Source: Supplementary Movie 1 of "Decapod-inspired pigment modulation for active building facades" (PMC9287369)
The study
The authors take marine animals that move pigment within their skin as a model for window layers whose shading can be changed. They pump dark fluid into and out of thin liquid-filled cells and measure the shape, area covered and light transmitted.

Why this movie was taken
It sets a biological example beside the engineered device. Left panel ("Tilapia skin"): time-lapse of fish melanophores (dark pigment cells) exposed to 200 µM adrenaline, taken from a public video by Richard Wheeler and played in reverse, so the order of events is opposite to the real response. No fluorescent marker is described; the dark colour is the cell's own pigment. Right panel ("Building skin"): a Hele-Shaw cell, two closely spaced clear plastic plates (about 1 mm gap in this study) filled with clear viscous oil, into which a less viscous aqueous pigment fluid (carbon black in this study) is injected. Dark grey is the pigment fluid. Scale bar 2 cm, right panel only. Frame interval, flow rate and left-panel scale are not stated; the two panels need not share a time scale.

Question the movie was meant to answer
How does the distribution of pigment change over time in the fish cell and in the device, and how far do their shapes resemble each other?

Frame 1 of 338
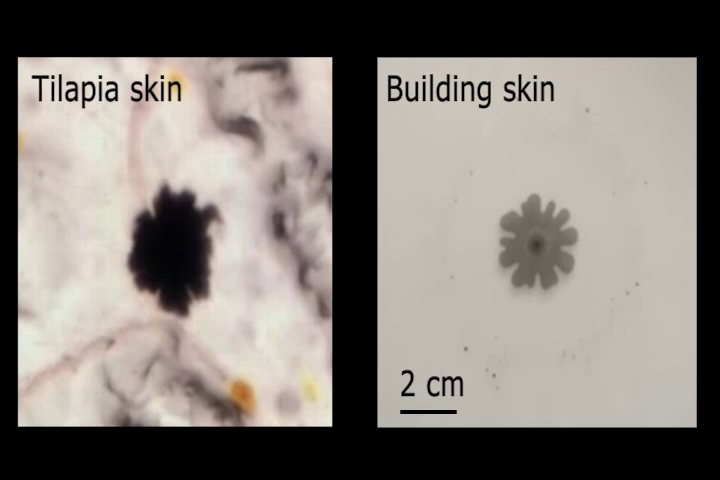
The tilapia melanophore holds its melanin in mostly central, tightly packed melanosomes, the late state of an adrenaline response, because this footage runs backward. In fish melanophores generally, adrenaline acts mainly through α2-adrenergic receptors to lower cAMP, and dynein then hauls melanosomes along microtubules toward the cell centre (epinephrine-driven aggregation in zebrafish, PMC6433852). When cAMP rises, kinesin-2 carries them outward and actin-based myosin V helps spread them. The cell keeps its branched outline throughout; only the pigment travels, so skin lightens or darkens within minutes.

Here the pigment mass is too dense to resolve single granules, yet its edge is notched into short lobes, with one thin curl trailing outward. These are probably the bases of processes still holding some melanosomes, whose emptied outer parts are transparent and unseen. Small orange and yellow pigment cells, which could be xanthophores or erythrophores since tilapia skin has both (PMC13465509), and a likely capillary lie nearby.

The device instead moves pigment by pressure. Its thin aqueous fluid, pushed into viscous oil, has already formed a blob nearly 3 cm wide with about ten blunt fingers, as expected from Saffman–Taylor instability, around a darker centre that is probably the inlet. The movie asks whether motor-driven transport along fixed cell arms and unstable fluid invasion yield similar branched shapes.

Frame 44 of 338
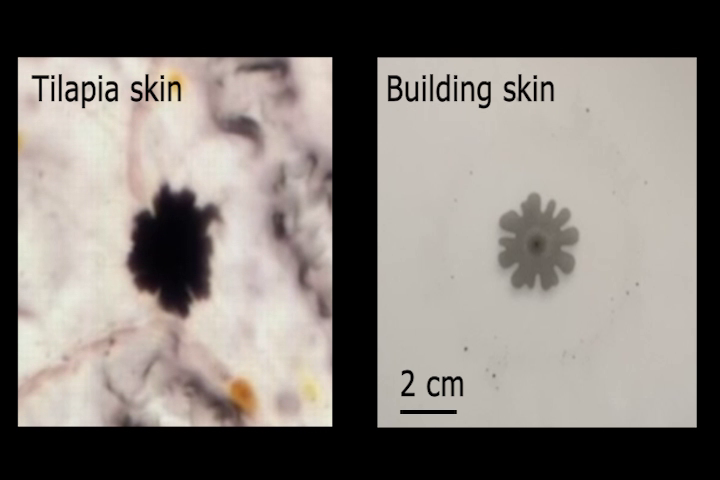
The melanophore's pigment is almost static over this interval. Because the footage is reversed, this stretch is the end of the adrenaline response, when aggregation has nearly levelled off. Most melanosomes have probably already been drawn inward, and dynein-driven pull under low cAMP now mainly holds them packed, with crowding limiting further compaction. The mass keeps its lobes, notches and trailing curl, with at most a marginal outward shift of its edge. In real time that shift would be the last slow inward creep. The lobes staying in the same places fits pigment confined to the bases of fixed processes, though the outer arms remain unseen.

In the device, the fluid advances very slightly: the finger tips reach a little farther while their number and the clefts between them stay the same. Existing fingers are lengthening, with no clear tip splitting yet. Both systems keep their lobed outlines, but neither has redistributed much pigment so far.

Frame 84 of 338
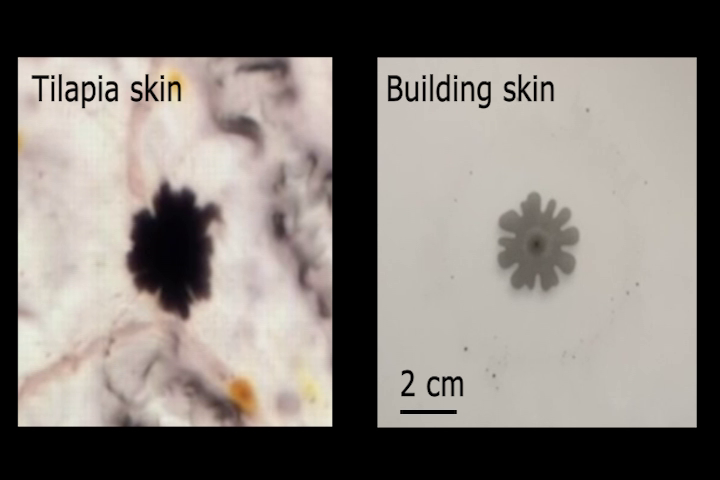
The melanophore is still close to its fully aggregated state, with its melanosomes held near the centre. The mass lengthens very slightly: its upper and lower lobes reach a little farther and the lower clefts look a bit clearer. Because playback is reversed, the cell was really making its last small inward adjustment, probably as dynein packed the remaining granules against an already crowded centre. Every lobe and the trailing curl keep their places, as expected if melanosomes move along fixed tracks.

A faint thread now runs outward from the cell's lower-left edge. It might be a sparse file of melanosomes in a thin process, which in real time would be late stragglers coming home, but it is weak enough to be a compression trace.

The device's fluid advances by one barely visible step, gaining under 3% in area, and is otherwise perfectly still. Stillness that complete more probably comes from slowed or held footage than from a stalled front, so it says little about the flow. Too little pigment has moved in either system to compare how they spread.

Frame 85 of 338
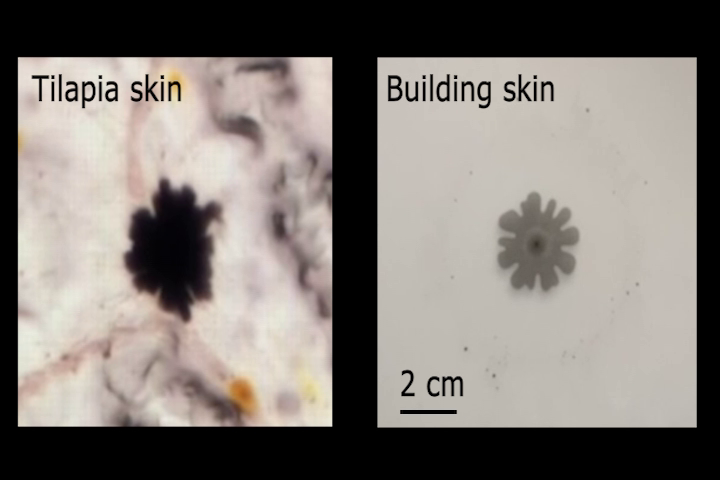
The melanophore's lobes stand out more clearly in this single step. The left lobe and the tips of the upper and lower lobes reach slightly farther, and the clefts on the lower side are sharper. In reversed footage, the real cell was drawing these lobes in and closing the gaps between them. That fits dynein pulling the last melanosomes from the bases of neighbouring processes until they merged into one central mass. The lobes and curl keep their places, again as expected for fixed tracks. This much change in one frame probably reflects a step between time-lapse images, so it gives no transport speed, and some of the sharpening may be image refresh.

The thread at the lower left is now fainter and broken, and the specks near the likely capillary have also changed, which weakens my earlier suggestion of a file of melanosomes.

The device's fluid front does not move, so the change here is confined to the cell.

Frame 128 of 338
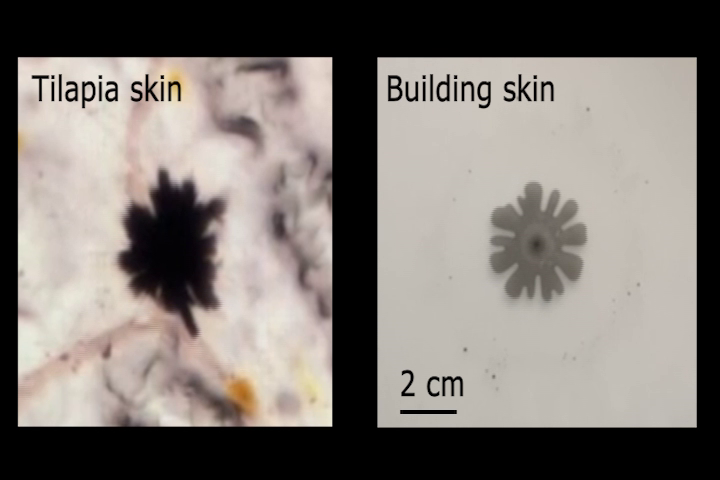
The melanophore now shows melanosome traffic along an individual process. Pigment creeps outward at first, then steadily fills a straight, narrow arm at the lower end of the cell, while the other lobes lengthen less and the clefts between them deepen. In real time this arm was emptying toward the centre and the lobes were merging. The near-constant width of the pigment-filled stretch fits granules confined to a tube, probably hauled by dynein along parallel microtubules with their minus ends at the cell centre. The uneven travel may reflect differences in arm length or melanosome load. Retraction of the arm itself would look similar, since the membrane is unseen, but fish melanophores generally keep their arms.

The device is exactly still until about frame 100, probably because its footage is held, then its fluid widens from about 2.9 to 3.4 cm. The broader fingers advance while some narrow neighbours lag, probably shielded from the pressure gradient; the deepest cleft bases move out only about 0.1 cm. Both outlines become more deeply lobed, but the cell's lobes probably follow existing arms, whereas the device's fingers compete as they form.

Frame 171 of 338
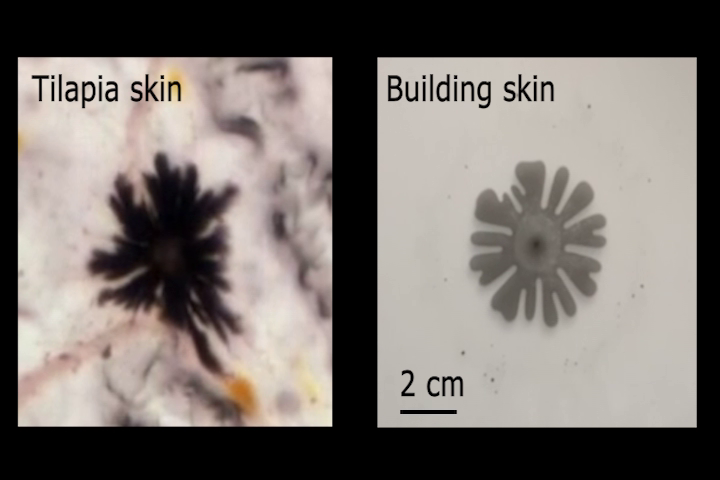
The melanophore now shows melanosome transport in nearly all its arms, and its centre thins as they fill. The lobes lengthen and split into narrow files, and from midway a paler spot opens at the cell centre and grows. In real time, converging granules were closing that spot, probably by piling up around and over the nucleus. Centre and arms changing in opposite directions supports redistribution of pigment within the cell over simple arm retraction. In the lower arm, pigment is thicker distally than along its neck, so granules probably travelled as an uneven stream. Spread quickens late in the interval; reversed, aggregation was faster at first and slowed as the centre crowded, assuming uniform playback.

The device's fluid widens from about 3.4 to 4.8 cm. Clefts deepen mainly because tips advance, and several broad tips now flatten or notch, the first clear tip splitting. The cell's finer divisions probably reveal existing arms; the device creates its branches as it flows.

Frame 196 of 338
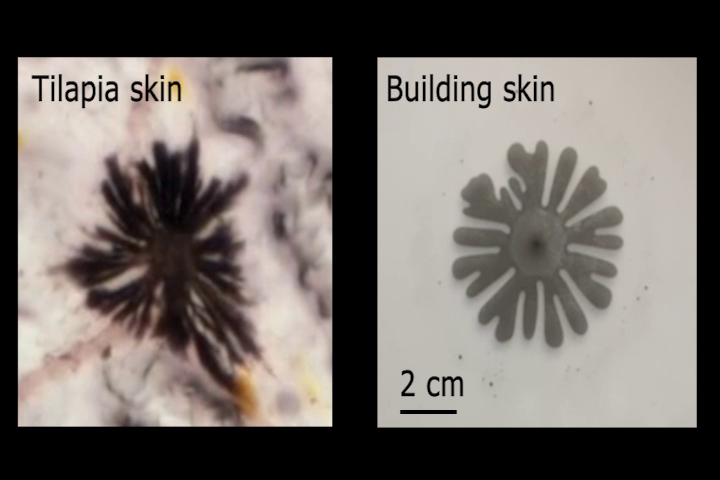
The melanophore is now emptying its centre into many separate files of melanosomes. The cell body fades from near-black to translucent brown, the slits between arms reach farther inward, and the tips lengthen, with the left lobe fraying into sparse points. In real time, scattered granules were joining dense files that converged and piled up, probably thickening the cell body until pigment hid the gaps between arm bases. The pale area is now broad and irregular, so it probably reflects thinner pigment across the whole cell body, not just the nucleus as I suggested earlier. Pigment also reaches and partly covers the orange pigment cell beside the lower arm, consistent with an existing process crossing it.

The device's fluid widens from about 4.8 to 6.0 cm. Its notched tips divide further, while the deepest cleft bases creep outward only about 0.1 cm, probably because the oil left between fingers is sheltered from the pressure gradient. The fluid already in place also darkens, from about 0.53 to 0.48 of the surrounding brightness, probably because its layer thickens in the gap. So as played the two systems shade in opposite ways: the cell's centre pales as its fixed pigment spreads, whereas the device's centre darkens because fluid keeps arriving.

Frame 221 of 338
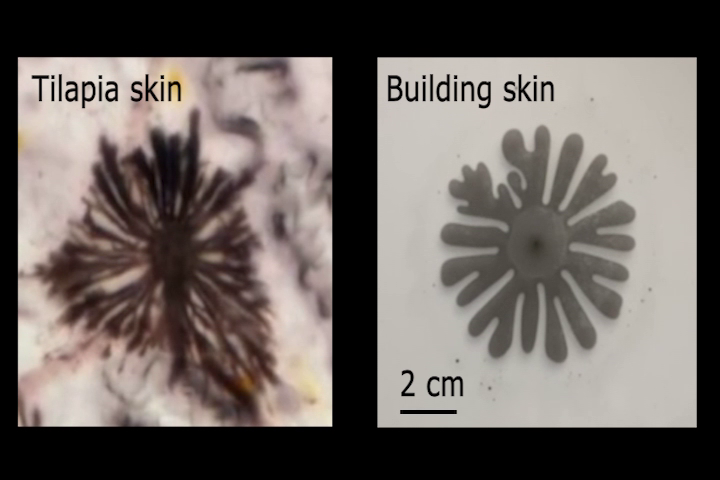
The melanophore's redistribution is now mainly within its arms. The left and lower files lengthen, fray and fade from near-black to brown, while the cell body changes little. In real time, dispersed melanosomes were gathering into denser inward-moving files, and the centre thickened mainly later, probably once these streams arrived in bulk. The upper arms stay nearly black, though one thin arm fills farther out. They may carry more melanosomes, overlap in depth or differ in transport timing; the movie cannot separate these. The main pale gaps keep their places as pigment spreads around them, supporting fixed arms. Lower files now largely cover the orange pigment cell, so pigment in one cell can mask its neighbour. Dark, branch-like tips also enter from beyond the lower-left edge, probably arms of a neighbouring melanophore responding too.

The device's fluid widens from about 6.0 to 6.9 cm and some tips split into several lobes. The fluid already in place keeps darkening, and it is darker near the inlet than at the tips, so the pigment layer probably does not fill the gap at once but thickens behind the front. Slower tip advance is therefore expected under steady injection, both from the growing perimeter and from fluid spent on thickening. The cell's arms instead lighten as their granules spread out.

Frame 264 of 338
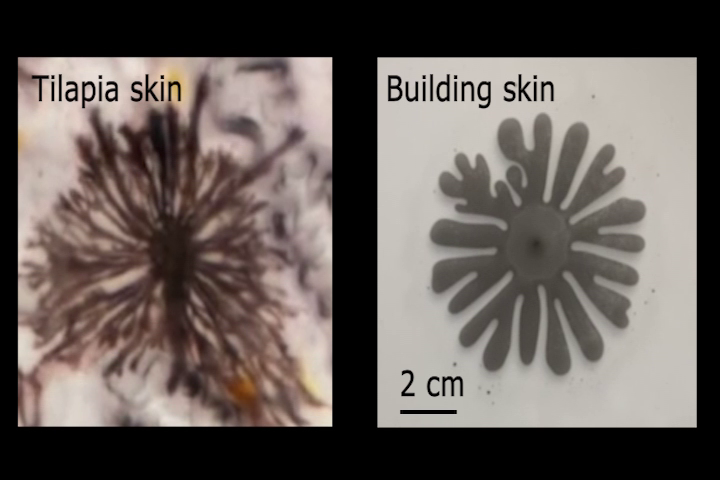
The melanophore now spreads melanosomes through a finely branched set of arms, while its cell body stays compact and dark, probably because it is thickest there. The upper arms, almost black before, lengthen, separate and fade to brown. In real time their pigment was condensing before the left and lower arms reached their densest, so transport timing differed between arms, although the darkest upper files may also hold more granules. A long arm toward the out-of-focus dark pigment beside the cell first appears as a thin trace, then thickens; reversed, its load drained to a last trailing file. At the left edge, files fork finely, probably showing existing terminal branches that guide pigment as it moves. As the lower files thin, more of the orange cell's colour shows through, so masking depends on melanosome density as well as coverage. The probable neighbouring melanophore beyond the lower-left edge finishes filling its visible arms midway, together with this cell's lower arms, so they probably responded at a similar time.

The device's fluid widens from about 6.9 to 7.6 cm, mostly by lengthening existing fingers, with little new splitting. It goes on darkening behind the front, so some added fluid deepens shading without widening it. Its branching stays much coarser than the cell's.

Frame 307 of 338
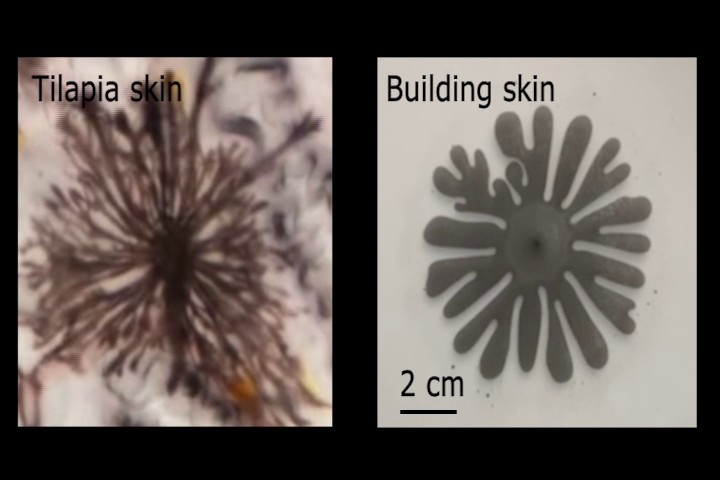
The melanophore is now redistributing pigment mainly in its upper arms, while most left and lower arms and the cell body barely change. The upper-left files lengthen steadily, fork into finer tips and fade, and the long arm toward the out-of-focus dark pigment fills farther out. In real time, these arms were emptying from their tips and their granules were bunching farther in, while most other arms had not visibly started. Pigment beyond the upper-left edge, probably another melanophore's arms, spreads into view over the same stretch, while the neighbour beyond the lower-left edge stays unchanged. A stagger that follows position across several cells suggests that adrenaline reached the upper side first; local differences in receptors, cAMP loss or transport within arms remain possible. The little-changed centre suggests this pigment was still travelling within the arms. One upper file remains nearly black, so arm overlap or a heavier load remains possible.

The device's fluid widens from about 7.6 to 8.0 cm with the same fingers, then stops abruptly near frame 299, when its darkening stops too. Growth up to that point slows as expected if a steady flow feeds a longer perimeter and a thickening layer, so the abrupt halt probably marks the end of injection.

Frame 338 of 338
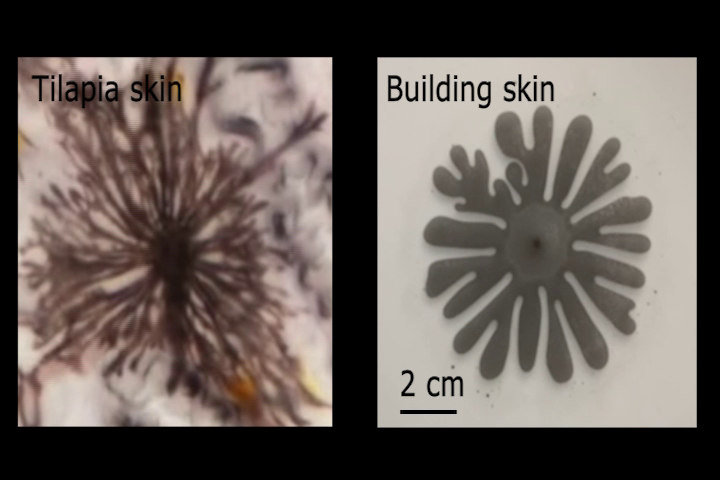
The melanophore reaches its most dispersed state of the movie, which in real time is the earliest recorded part of the adrenaline response. Pigment in the upper arms still extends farther out, partly beyond the field, while the other arms and cell body barely change. Reversed, these upper arms were the first to respond visibly, their melanosomes bunching as dynein-driven inward transport probably began to dominate. A dark clump at one upper arm tip thins to brown, which fits local crowding of granules. The darkest upper file lightens only partly and stays darker than its neighbours, so arm overlap or a heavier load may still contribute. Probable neighbouring arms beyond the upper-left edge also still fill slightly, so in real time they too were among the first to move. Even at this spread, pigment leaves clear gaps between arms, so cell shape probably limits shading.

The device's fluid stays about 8 cm wide, with fingers and darkness unchanged throughout, so injection was already over. Both systems end as radial, branched patterns, but the cell's finer one probably follows existing arms and their microtubules, whereas the device's records its flow history.

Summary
The tilapia melanophore changes skin shading by moving melanosomes within a branched cell. Reversed playback turns its adrenaline-driven aggregation into apparent dispersal. In real order, pigment begins spread through fine arms (frame 338). The upper arms bunch first (338 to about 265), then the left and lower arms condense into dense files (about 245–196). The centre thickens mainly after that (196–150), and packing slows to almost nothing (85–1). Probable neighbouring melanophores at two edges of the field move too, the upper one early and the lower one later. From other work, adrenaline lowers cAMP and dynein carries melanosomes inward along microtubules, while kinesin-2 and myosin V spread them (motors, PMC6433852); no motor is visible here.

The device runs forward. Pressure drives thin pigment fluid into viscous oil, and the unstable front forms fingers. Its width grows from about 2.9 cm (85) to 4.8 cm (171), 7.6 cm (264) and 8 cm (about 299), then stops abruptly. Tips split mainly around 150–221. The deepest cleft bases creep from about 1.0 to 1.5 cm from the inlet while tips go from 1.5 to 4.3 cm. From about 171 the fluid also darkens where it already lies, from about 0.53 to 0.38 of the surrounding brightness near the inlet, probably because its layer thickens. No frame interval is given, so these are playback times, and the still start is probably held footage.

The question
Partly answered. Both systems, as played, go from a compact lobed mass (frames 1, 85) through deeply cleft lobes (171) to a radial branched pattern (264, 338). Device area grows about eightfold (roughly 6 to 46 cm²) and the cell's visible dark area about sixfold, an underestimate because arms leave the field. They look most alike up to about 171. Later the cell has many thin, forking files that pale as pigment spreads and its centre clears, while the device keeps fewer, thick fingers that darken, most strongly near the inlet, because fluid is added. The cell probably refills fixed arms; the device makes its branches as it flows. Reversal means the shared outward spreading compares cell aggregation with device injection. Rates cannot be compared, and brightness is uncalibrated.

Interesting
1. Parts of the melanophore respond at different times: in real order the upper arms bunch first, side arms next, and left and lower arms last. Neighbouring pigment at the upper edge also moves early and at the lower edge late. This favours adrenaline arriving from the upper side over differences built into single arms, though local receptors, cAMP or microtubules could add to it. The stagger is clear, its cause unknown. Reverse the flow direction of adrenaline, and image a cAMP sensor with tracked melanosomes.

2. A pale spot at the cell centre closes late in aggregation (171 to 150, in real order). Melanosomes may pile around the nucleus or centrosome before covering it, or the whole cell body may thicken. The closure is clear, its identity uncertain. Label nucleus, centrosome and membrane, and image in depth.

3. The orange cell, a probable xanthophore or erythrophore, is partly covered by the melanophore's pigment when dispersed (264, 338) and uncovered when aggregated (1). One cell may thus tune another's visible colour. Once uncovered, the orange patch shrinks only slightly (by about a fifth), which could be weak aggregation or compression; it may be less adrenaline-sensitive or already aggregated. Masking is fairly certain, the rest a guess. Measure both pigments through adrenaline and washout.

